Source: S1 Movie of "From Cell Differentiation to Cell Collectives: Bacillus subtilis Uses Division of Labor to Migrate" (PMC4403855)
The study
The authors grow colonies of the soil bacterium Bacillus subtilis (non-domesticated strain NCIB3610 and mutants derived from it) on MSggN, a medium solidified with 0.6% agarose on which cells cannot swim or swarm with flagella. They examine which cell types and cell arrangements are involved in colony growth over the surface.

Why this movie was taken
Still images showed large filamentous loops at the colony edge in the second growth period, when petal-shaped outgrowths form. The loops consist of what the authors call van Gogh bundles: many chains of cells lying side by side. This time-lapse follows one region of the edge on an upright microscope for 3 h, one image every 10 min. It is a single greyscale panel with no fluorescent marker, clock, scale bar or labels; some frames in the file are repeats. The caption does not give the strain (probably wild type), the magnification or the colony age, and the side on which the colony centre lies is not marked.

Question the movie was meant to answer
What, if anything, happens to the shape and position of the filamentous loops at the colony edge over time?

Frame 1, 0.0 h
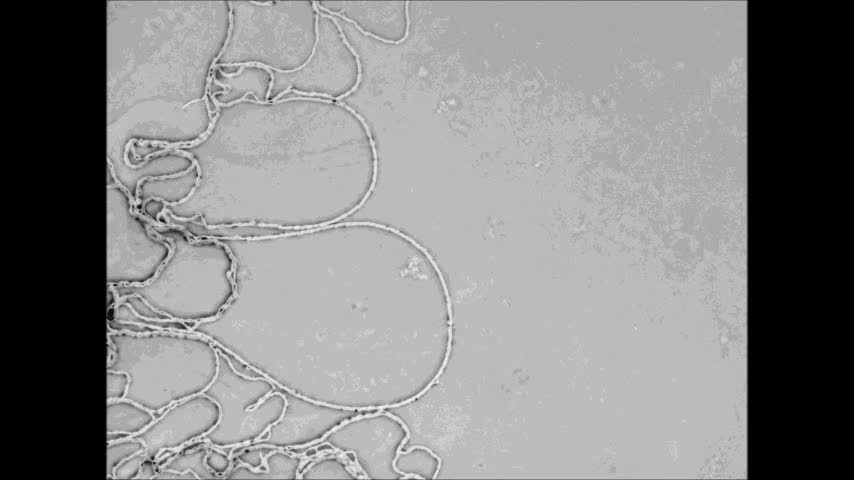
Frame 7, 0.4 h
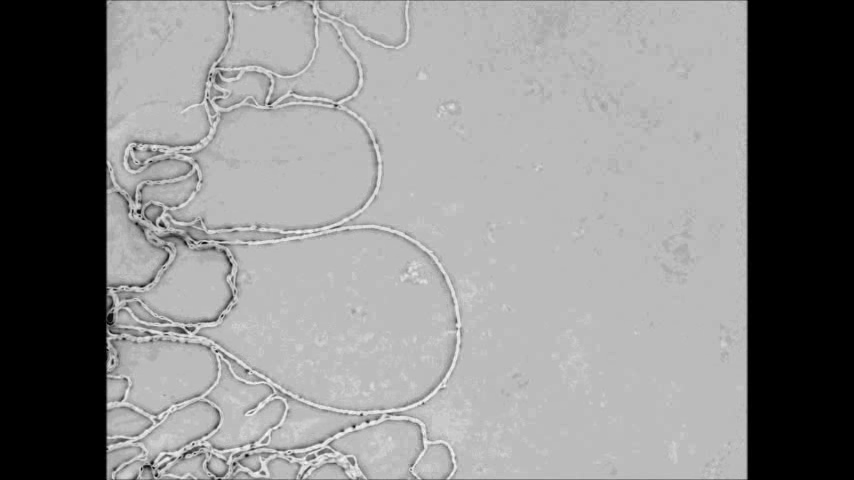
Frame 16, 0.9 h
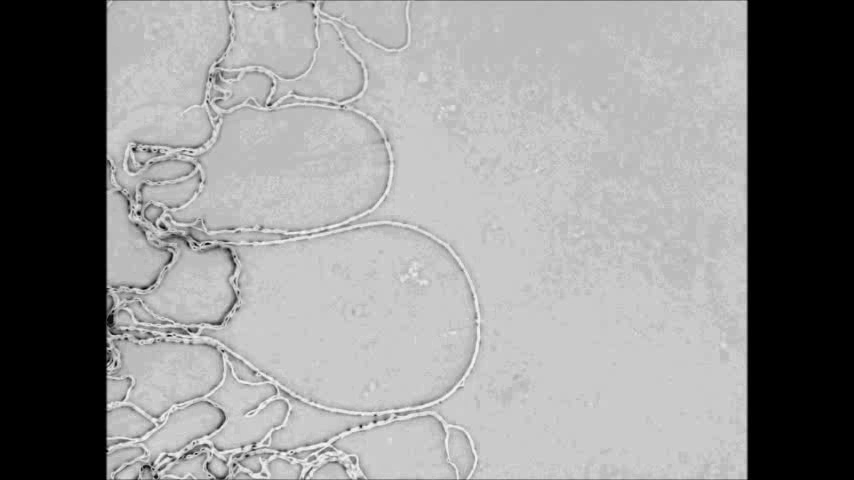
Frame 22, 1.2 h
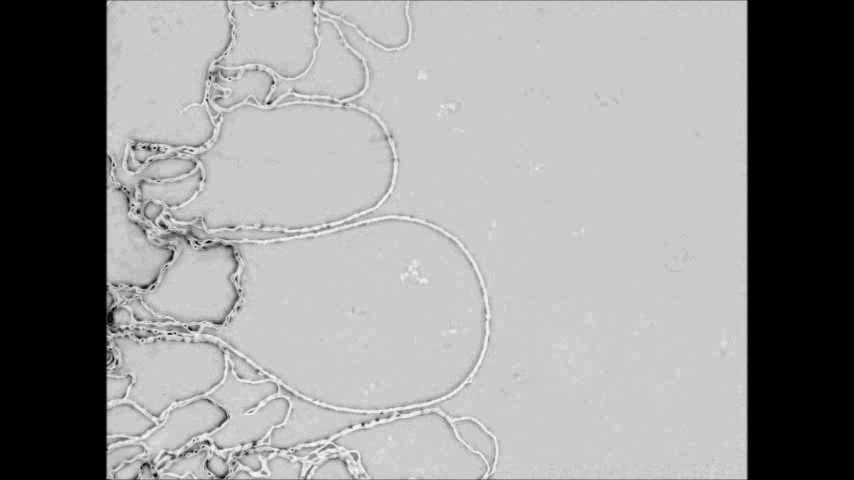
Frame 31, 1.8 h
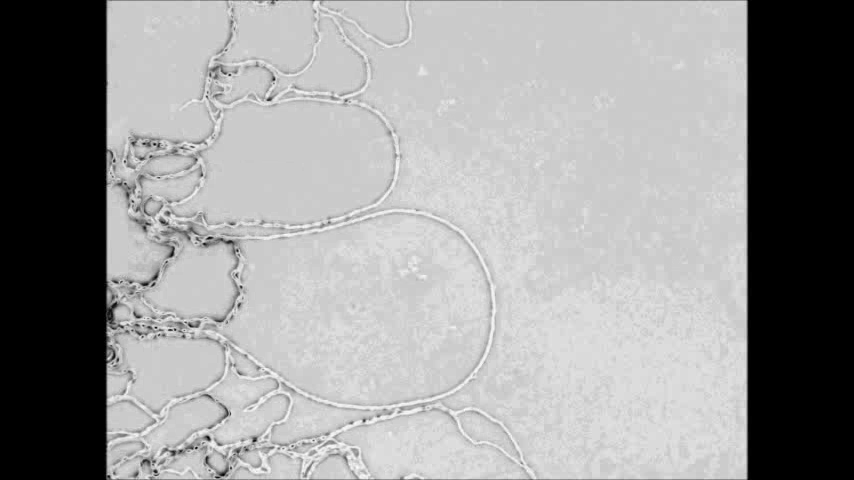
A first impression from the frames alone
The loop advances as one intact bundle that lengthens along its free part. The frames show the larger loop's smooth front sliding away from enclosed debris while its bases stay nearly fixed. A spur and a knot ride outward on it, and earlier measurements found short and long stretches lengthening by similar fractions. Inference: cells elongate all along the bonded chains, so the whole bundle acts as a motor. Tip addition or simple paying out from the base would not do this. If so, the outward push should grow with loop length, because every cell adds to the same arc, and long loops would tend to win the edge. The larger loop does gain more than the upper one, but two loops cannot establish scaling.

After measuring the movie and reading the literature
Bacterial loop lengthens along its whole free part
A loop of bundled bacteria at a colony's edge moves outward because it lengthens by about the same fraction (13-14% in 2.3 hours) all along its free part, and some further length appears to slide in from the two legs that join it to the colony.

Loops of bundled cell chains at a Bacillus subtilis colony edge move outward. Does the new length arise all along the loop, at its front, or at its bases?

Some tests cannot be run. No cell is resolved, there is no second movie, and two loops cannot show how speed depends on length. Everything below is from one movie.

The movement is real. After removing repeats and correcting drift on debris whose spacing does not change, the larger loop's front advances 45 px past still debris over frames 1-40, and its traced length grows 20.5%.

To locate the new length, the bundle was unrolled into a straight strip and its surface marks followed. A knot, a spur and dark dots ride outward. Material on the free arc stretches 13.6%, similarly on flanks and front; across nine settings the slope is 1.137-1.150, and tracking back returns to the start within half a pixel rms. Synthetic pay-out and tip-growth sequences give clearly different results. The upper loop stretches 12-15%. So in 2 of 2 loops measured, lengthening is spread along the free arc. Cell elongation is the obvious cause, but it is inferred.

The first reader's account needs two corrections. First, the bases keep their outline, but material moves through them. Direct matching shows both legs of the larger loop sliding outward by about 15-20 px by frame 22. If the legs stretch like the arc, 27-33% of the gain came in this way by frame 40. That share is an extrapolation: the late leg matches fail on the lower leg and are weak on the upper, where they do not show the expected stretch. Second, longer did not mean faster. The stretch rate falls from about 2% to below 1% per 10 min while the loop is longest, and both fronts slow together. Drying, light, nutrients, drag and uneven frame times cannot be separated.

The source paper already proposes the mechanism. It says loops push themselves out as they grow, draws cell division along the bundle as the drive in Fig 11, and models filaments in which any cell may elongate between fixed ends. I found no measurement of local stretch or leg sliding in the figures and texts opened. Related work models chains lengthening along their contour, whereas early free-ended arms extend mainly from tip cells.

The finding is mostly ordinary: it measures what the authors proposed. What remains is the uniformity itself and a sign, from one loop, that the true anchors lie deeper than the visible bases.

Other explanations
1. Pay-out from the base alone: excluded; the tracker returns 1.00 for it and 1.136 is seen. 2%. As a contributor it stands.
2. Growth at the front only: excluded; front segments do not stand out. 2%.
3. Slip of chains inside the bundle: outer dots, spur and inner texture move together within about 2 px; single-chain slip is below resolution. 15% as a contributor. A neighbouring bundle may slide along the lower leg (about +63 against +50 px, one mark, by eye).
4. Passive stretching by a pull on the front: no film edge seen, not measured. 8%.
5. Drift, zoom or focus artefact: debris spacing is fixed. 1%.
6. Slowing caused by imaging (drying, light, cooling) or uneven frame times: cannot be told from nutrients or drag; there is no clock.

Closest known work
PMC4403855 (source, opened) is nearest: same movie, same mechanism proposed and modelled. What is left as new: the measured local stretch, and the sign that the visible bases are not fixed as in the model.
PMC6533293 (passages opened): single chains and multilayered circles of chaining B. subtilis on agarose, modelled with exponential lengthening along the chain and friction. Same motor; differs in strain, and in not being matrix loops with two ends held.
PMC13506060 (passages opened): bacterial chains in a liquid crystal, modelled with tangential speed proportional to distance along the chain. Same kinematics assumed, other setting.
PMC5660684 (passages opened): in early free-ended B. subtilis arms, tip cells contribute most to extension; here no front excess.
PMC1501027 and PMC5374384: search listing only, not opened.

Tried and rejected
Ridge traces without continuity jumped to dust or neighbouring strands and were replaced; frames 43-52 still wander and were not used. Tracking that includes the outside near 350-410 px picks up a neighbouring bundle, giving ratios of 0.95-1.40 there. End-to-end length of the upper loop is unreliable. Lower-leg tracing into the colony failed. Late direct matching of legs failed or was weak. Per-20-px ratios scatter from 1.01 to 1.30, so uniformity is shown only for segments of about 40-70 px. Two loops cannot test scaling.

